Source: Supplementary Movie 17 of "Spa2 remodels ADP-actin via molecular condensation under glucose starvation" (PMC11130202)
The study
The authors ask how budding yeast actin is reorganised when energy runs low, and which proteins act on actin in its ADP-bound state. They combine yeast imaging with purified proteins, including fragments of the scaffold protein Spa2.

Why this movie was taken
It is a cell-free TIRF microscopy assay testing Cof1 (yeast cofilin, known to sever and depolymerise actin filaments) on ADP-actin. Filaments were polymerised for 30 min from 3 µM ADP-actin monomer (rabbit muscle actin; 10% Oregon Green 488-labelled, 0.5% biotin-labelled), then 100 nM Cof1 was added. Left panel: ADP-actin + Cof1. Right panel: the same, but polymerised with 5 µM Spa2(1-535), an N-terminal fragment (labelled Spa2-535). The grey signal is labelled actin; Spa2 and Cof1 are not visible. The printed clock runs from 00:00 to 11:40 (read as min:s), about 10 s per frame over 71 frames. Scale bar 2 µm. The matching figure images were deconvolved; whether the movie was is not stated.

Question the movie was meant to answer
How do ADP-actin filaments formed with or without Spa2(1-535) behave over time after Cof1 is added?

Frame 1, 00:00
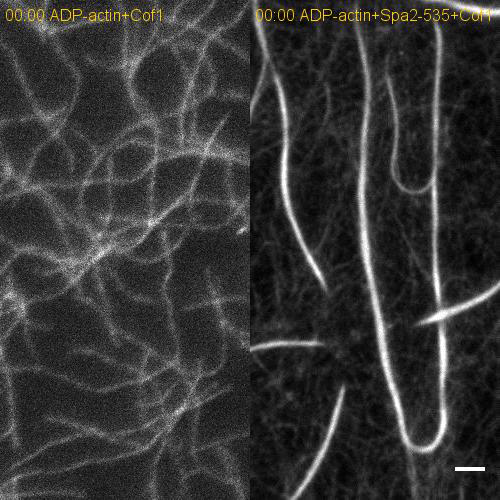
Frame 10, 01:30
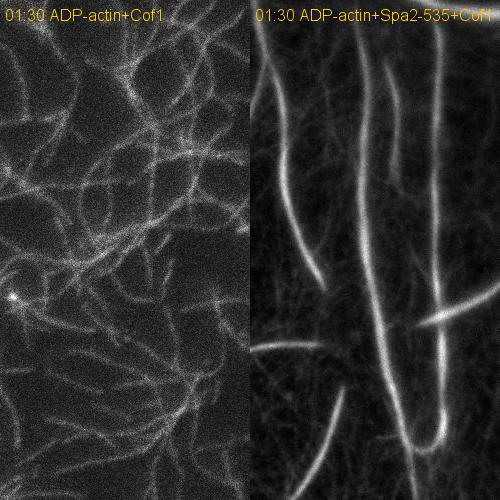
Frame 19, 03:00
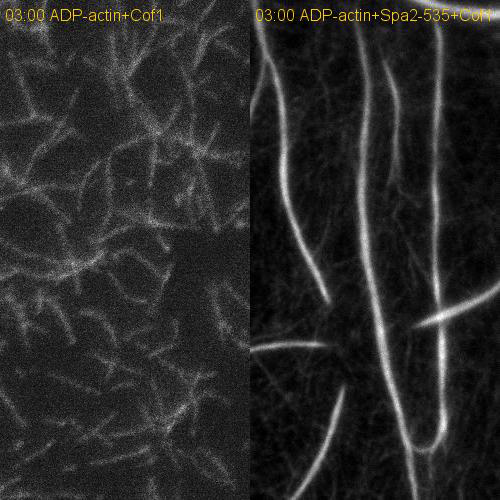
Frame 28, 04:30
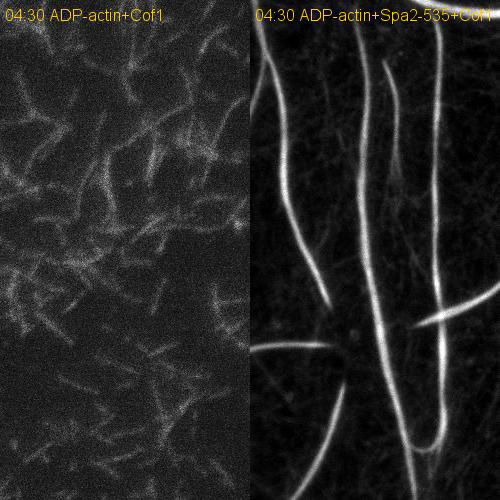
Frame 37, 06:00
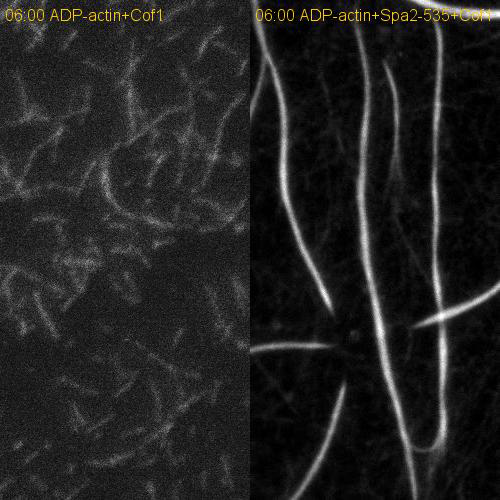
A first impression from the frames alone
A bent bundle is depleted only at its turn, while the straight tail beyond it gains signal. Seen: the turn thins to a thread while both straight arms stay thick and sharp, and the tail brightens early (notes: turn about half by 02:00 and under a tenth by 09:00; tail up about 70% by 03:00). Bleaching or defocus should affect neighbouring segments alike. Known: cofilin is reported to sever bent filaments more efficiently (PMC10111394). Inference: bent filaments are cut or released one by one, and some re-bundle along the straight path. Curvature would then select which Spa2 bundles survive. Purely elastic release without Cof1 could look the same.

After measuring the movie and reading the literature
Bent actin bundles thin out at their turn
In one field of cofilin-treated, Spa2-glued actin, both hairpin-shaped bundles (2 of 2) lost their tight turn while their arms survived, and at one of the two a straight tail roughly doubled as the turn faded; whether cofilin causes this is untested.

The test that would settle the cause cannot be run: the paper has no film of equally tight hairpins without cofilin, and cofilin is not labelled. What follows separates what is seen from what is guessed.

Seen. One field holds two actin bundles, glued by Spa2(1-535), folded into hairpins. Both (2 of 2) lose their turns after cofilin is added while their arms persist. The large turn falls to about half by 2 min and to background by 9 min; its arms keep 85-95% of corrected signal. Loss is strongest where curvature is 0.8-1.0 per um, although the right shoulder of the turn also falls to about 0.65-0.70. The small turn drops to a third within 1 min and its arm end frays. At one of the two hairpins, a straight tail continuing the left arm nearly doubles. Drift, bleaching, saturation and a transient defocus do not explain this.

The gain in the tail matches the loss from the turn nearly one for one for about 90 s, then falls to 70-85% by 3 min and about half by 4 min. Turn plus tail equals the feeding arm up to about 3 min, but is a third short by 9 min. Early rerouting followed by real loss or accumulating free ends fits best. Two facts limit this: the tail gain slightly leads the turn loss in the first minute, and another straight bundle gains 25% with no visible donor, so recruitment from the background may contribute.

Untested: the mechanism. Controls without cofilin point both ways. In Movie 16 one curved Spa2(1-535) branch disappears between 48 and 57 min, clearly above a background null at the start, while the straight branch beside it strengthens. But it is gentler, noisy, and its straight partner gains more than the curved branch lost, so transfer is not shown there. In Movie 21 one broad bend made with a trimeric construct keeps its signal for about 36 min. I put bundle relaxation and coarsening at about 45% and cofilin cutting of bent filaments at about 35%.

The source paper prints this field in Fig. 5c, where the turns visibly fade, but the passages I read report only high cofilin resistance and pooled intensity. The nearest paper opened, PMC10949937, shows bundling protects against cofilin; PMC10111394 and PMC5077295 already link bending to severing or shedding. What is new is only this example: two turns, one field, one junction. Buffer instead of cofilin on similar hairpins would decide it.

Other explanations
1. Cofilin selectively cuts bent filaments (about 35%). For: Cof1 is active in the left panel; preference for bent filaments is established (PMC10111394); late loss is unmatched by the tail; Movie 21's bend without Cof1 persists, though broader and with another crosslinker. Against: a curved Spa2(1-535) branch is lost without Cof1.
2. Tail grows by recruiting background filaments, turn lost separately (about 14%). For: the tail gain slightly leads the turn loss in the first 30-60 s (at 0:20 tail 1.31, turn 1.00); another straight bundle gains about 25% (ref5); the mesh fades; hairpin 2 has no tail gain. Against: close early match of gain and loss.
3. Turn lifts out of the TIRF layer (about 5%). No z-stack; but the thread stays sharp and in place until gone.
4. Bleaching, drift, scaling (about 1%): neighbouring stretches of one bundle differ many-fold.

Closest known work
Nearest: PMC10949937 (opened, passages): fascin bundling protects filaments from cofilin. Same: bundles resist cofilin. Differs: fascin; clusters homogeneous along two-filament bundles with the curved first micron excluded; no survival by bundle curvature.
PMC10111394 (opened, passages): review; cofilin severs bent regions better. Same rule, not shown for Spa2 bundles.
PMC5077295 (opened, passages): compressed actomyosin rings expel about 95% of bundles from curved parts. Same: curvature sheds filaments. Differs: actomyosin rings from yeast; no added cofilin.
PMC9068697 (not opened, abstract only): cofilin-decorated filaments in filopodia.
PMC11130202 (opened): source.
Left as new: only the example, two hairpin turns of Spa2-bundled ADP-actin lost beside surviving arms, with a time-resolved gain-loss match at one junction.

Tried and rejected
A check traces of the small hairpin and left bundle missed the structures; discarded and the small turn remeasured. Tip-advance traces gave nothing usable. Movie 16 'curved_base' trace is contaminated by merging branches and is not used. Movie 21 upper-bend radii were unstable (11-75 px) and are not used. No tail gain on the right side: Rtail stays 0.8-1.2. Rank correlation of loss with curvature (rho -0.53 to -0.60) uses dependent bins of one bundle: descriptive only. Filament-by-filament loss not resolvable. Searches for closer papers found none.

